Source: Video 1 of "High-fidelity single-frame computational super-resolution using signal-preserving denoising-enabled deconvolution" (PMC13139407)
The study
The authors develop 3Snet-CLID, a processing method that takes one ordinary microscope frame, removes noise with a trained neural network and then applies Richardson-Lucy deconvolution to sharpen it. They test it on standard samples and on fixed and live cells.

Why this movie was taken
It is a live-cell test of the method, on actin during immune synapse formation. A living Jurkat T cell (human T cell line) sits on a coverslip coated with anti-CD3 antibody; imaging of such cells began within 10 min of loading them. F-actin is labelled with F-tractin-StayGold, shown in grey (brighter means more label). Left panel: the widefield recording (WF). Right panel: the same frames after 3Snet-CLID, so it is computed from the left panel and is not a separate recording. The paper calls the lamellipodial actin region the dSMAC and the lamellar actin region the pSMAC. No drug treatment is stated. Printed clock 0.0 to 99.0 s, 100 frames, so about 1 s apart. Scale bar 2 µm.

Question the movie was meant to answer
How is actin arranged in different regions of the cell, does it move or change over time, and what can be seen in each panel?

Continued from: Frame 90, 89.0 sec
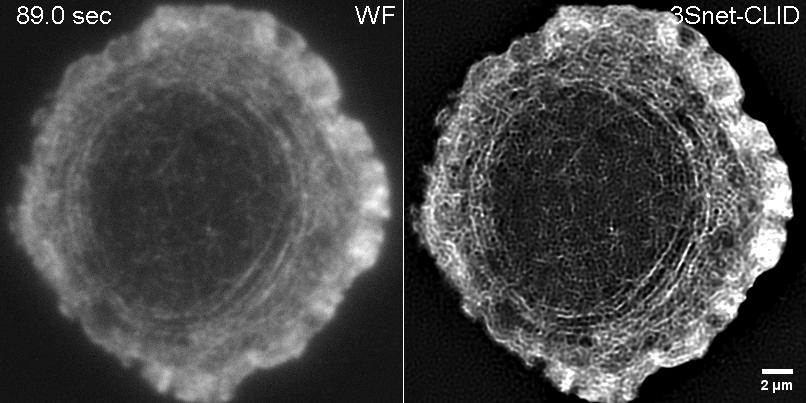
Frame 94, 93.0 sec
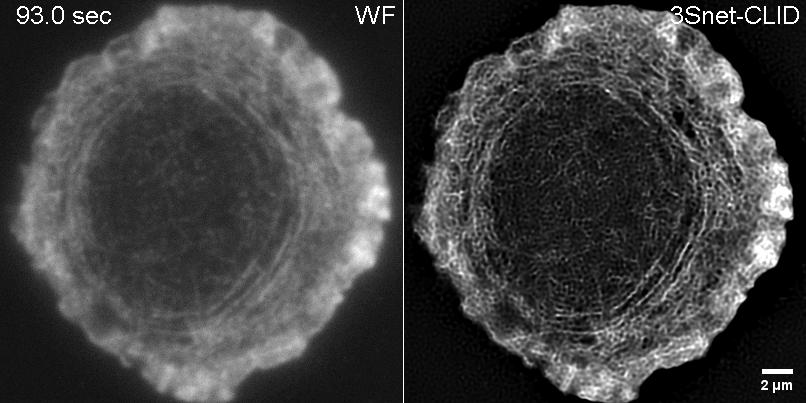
The pSMAC shoulder pulls back into straight strands while the centre loses its actin focus. At 89 s the shoulder arcs curve smoothly into the flank. From 91 s they run straighter from the top of the ring and by 93 s meet the flank at a blunt corner, in widefield too, so the rounder outline I described was brief. Dark slits between the outer shoulder strands deepen over the same seconds, as if filaments were gathering into bundles and emptying the gaps. Myosin II tension could do this, as could filament replacement. The flank strands persist, but the innermost is broken into short pieces by 92 to 93 s, after being carried inward to about 6 µm from the ring's centre. Breaking up there fits the fate of earlier inner arcs on the shoulder. Over these four seconds the arcs move inward at about 30 to 45 nm per second.

In the centre, the focus regains its arms and a long tail at 90 s, so their loss at 89 s was temporary. It shrinks to a faint cluster at 91 s and is gone by 92 s in both panels, through disassembly or loss of focus. The dSMAC lobes and edge hold.

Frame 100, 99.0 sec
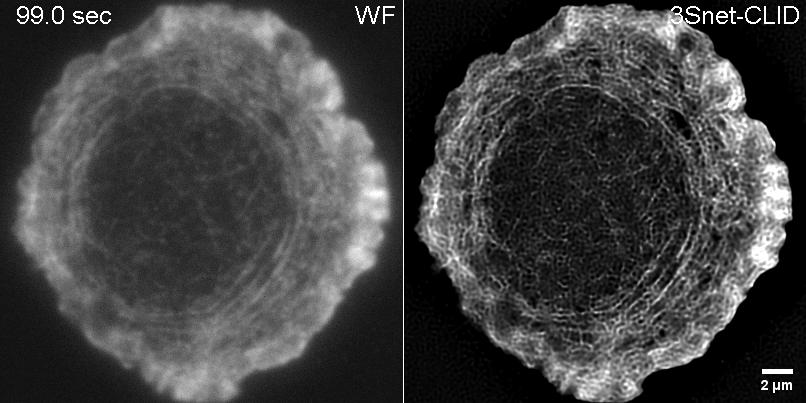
The pSMAC relaxes back into a rounded ring while the actin-poor centre gains filaments. The blunt corner where shoulder met flank at 93 s persists to about 96 s, then softens. By 98 to 99 s the inner arcs curve from the top of the ring toward the flank, where two or three strands run parallel, in widefield too. Easing tension or filament replacement could do this. A void between the shoulder strands, which can probably be followed back to about 77 s, elongates after drifting inward by a few tenths of a micrometre.

In the centre, an oblique filament near the flank appears at 96 s, lengthens into a bent one by 98 s and changes path by 99 s. Widefield shows it and several neighbours, so assembly or entry into focus is likely.

Over 99 s, the dSMAC, pSMAC and centre kept their positions while actin flowed through them. One shoulder arc moved 2.6 µm inward between 38 and 99 s, about 40 nm per second, whereas the innermost flank arc advanced only 1.6 µm in the whole movie and the far side less. The synapse thus keeps its form while its filaments enter at the margin, slow into arcs and disappear at the edge of the centre. Processing separates the arcs, but widefield must vouch for central filaments.

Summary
The Jurkat cell maintains a stable synapse by moving actin through it. Anti-CD3 engages its T-cell receptors; in other work, this drives Arp2/3 assembly at the edge, formin-made arcs and myosin II bundling (PMC5560663). Only F-actin is labelled here, so those drivers are inferred.

At 0 s the cell is already spread, with a dense dSMAC, a pSMAC of arcs and an actin-poor centre. These zones keep their places to 99 s while F-actin flows inward continuously. Along the flank, shoulder and top, the flow slows from about 60 nm per second in the dSMAC to about 30 in the pSMAC and to nothing inside the centre. On the opposite side the arcs move at only 10 to 15. Successive shoulder arcs travel inward, fade at the edge of the centre (by about 30 and 45 s) and are followed by others. Two lower-flank arcs converge into one by about 50 s. The flank straightens by 38 and 74 s, and a shoulder corner forms by 93 s and softens by 99 s. The dSMAC brightens and dims in lobes with little net edge advance. Short-lived filaments cross the centre, with a focus at 84 to 91 s.

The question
The movie answers this largely. It shows regional organisation: dense, lobed dSMAC actin, concentric pSMAC strands and a depleted centre with sparse filaments (0, 30, 58, 83 and 99 s). It also shows movement: steady retrograde flow in the dSMAC, slower and uneven centripetal movement of pSMAC arcs, and merging of arcs where the outer one catches the inner. These speeds bracket the inward speed of receptor microclusters in other Jurkat synapses, about 46 nm per second (PMC12936205), though receptors are not visible here.

Both panels give nearly the same arc speeds, so the flow is not a product of processing. Widefield shows the zones, broader arcs and some central filaments. 3Snet-CLID separates strands and gaps more clearly, but adds no independent evidence. Its fine central mesh, without a widefield counterpart, remains doubtful.

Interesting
First, inward flow is faster on one side, and the arcs there alternate between straight and curved (38, 46, 74, 82 s). Break-up of an inner arc before its successor arrives explains part of this (46 s); changing tension may explain the rest. I am confident of the flow and shape changes, not of the cause. In Jurkat cells elsewhere, flow depended mainly on actin polymerisation rather than myosin II (PMC6898998). Imaging labelled myosin II, inhibiting it or Arp2/3, and cutting arcs with a laser would test both.

Second, the centre forms brief filaments and a star-like focus (84 to 91 s), which arises where a short filament lay at 82 s. I am fairly confident the focus is real, less so of its origin, since WASP-dependent foci were not found in Jurkat cells (PMC4355629). TIRF imaging with WASP and receptor labels could distinguish assembly from entry into focus.

Third, a depleted patch keeps its place outside the flank arcs (14, 30 and 82 s) although the network around it flows inward, so it must be renewed. Local disassembly or membrane lifting could explain it, with low confidence in either. A membrane label with interference reflection would help.

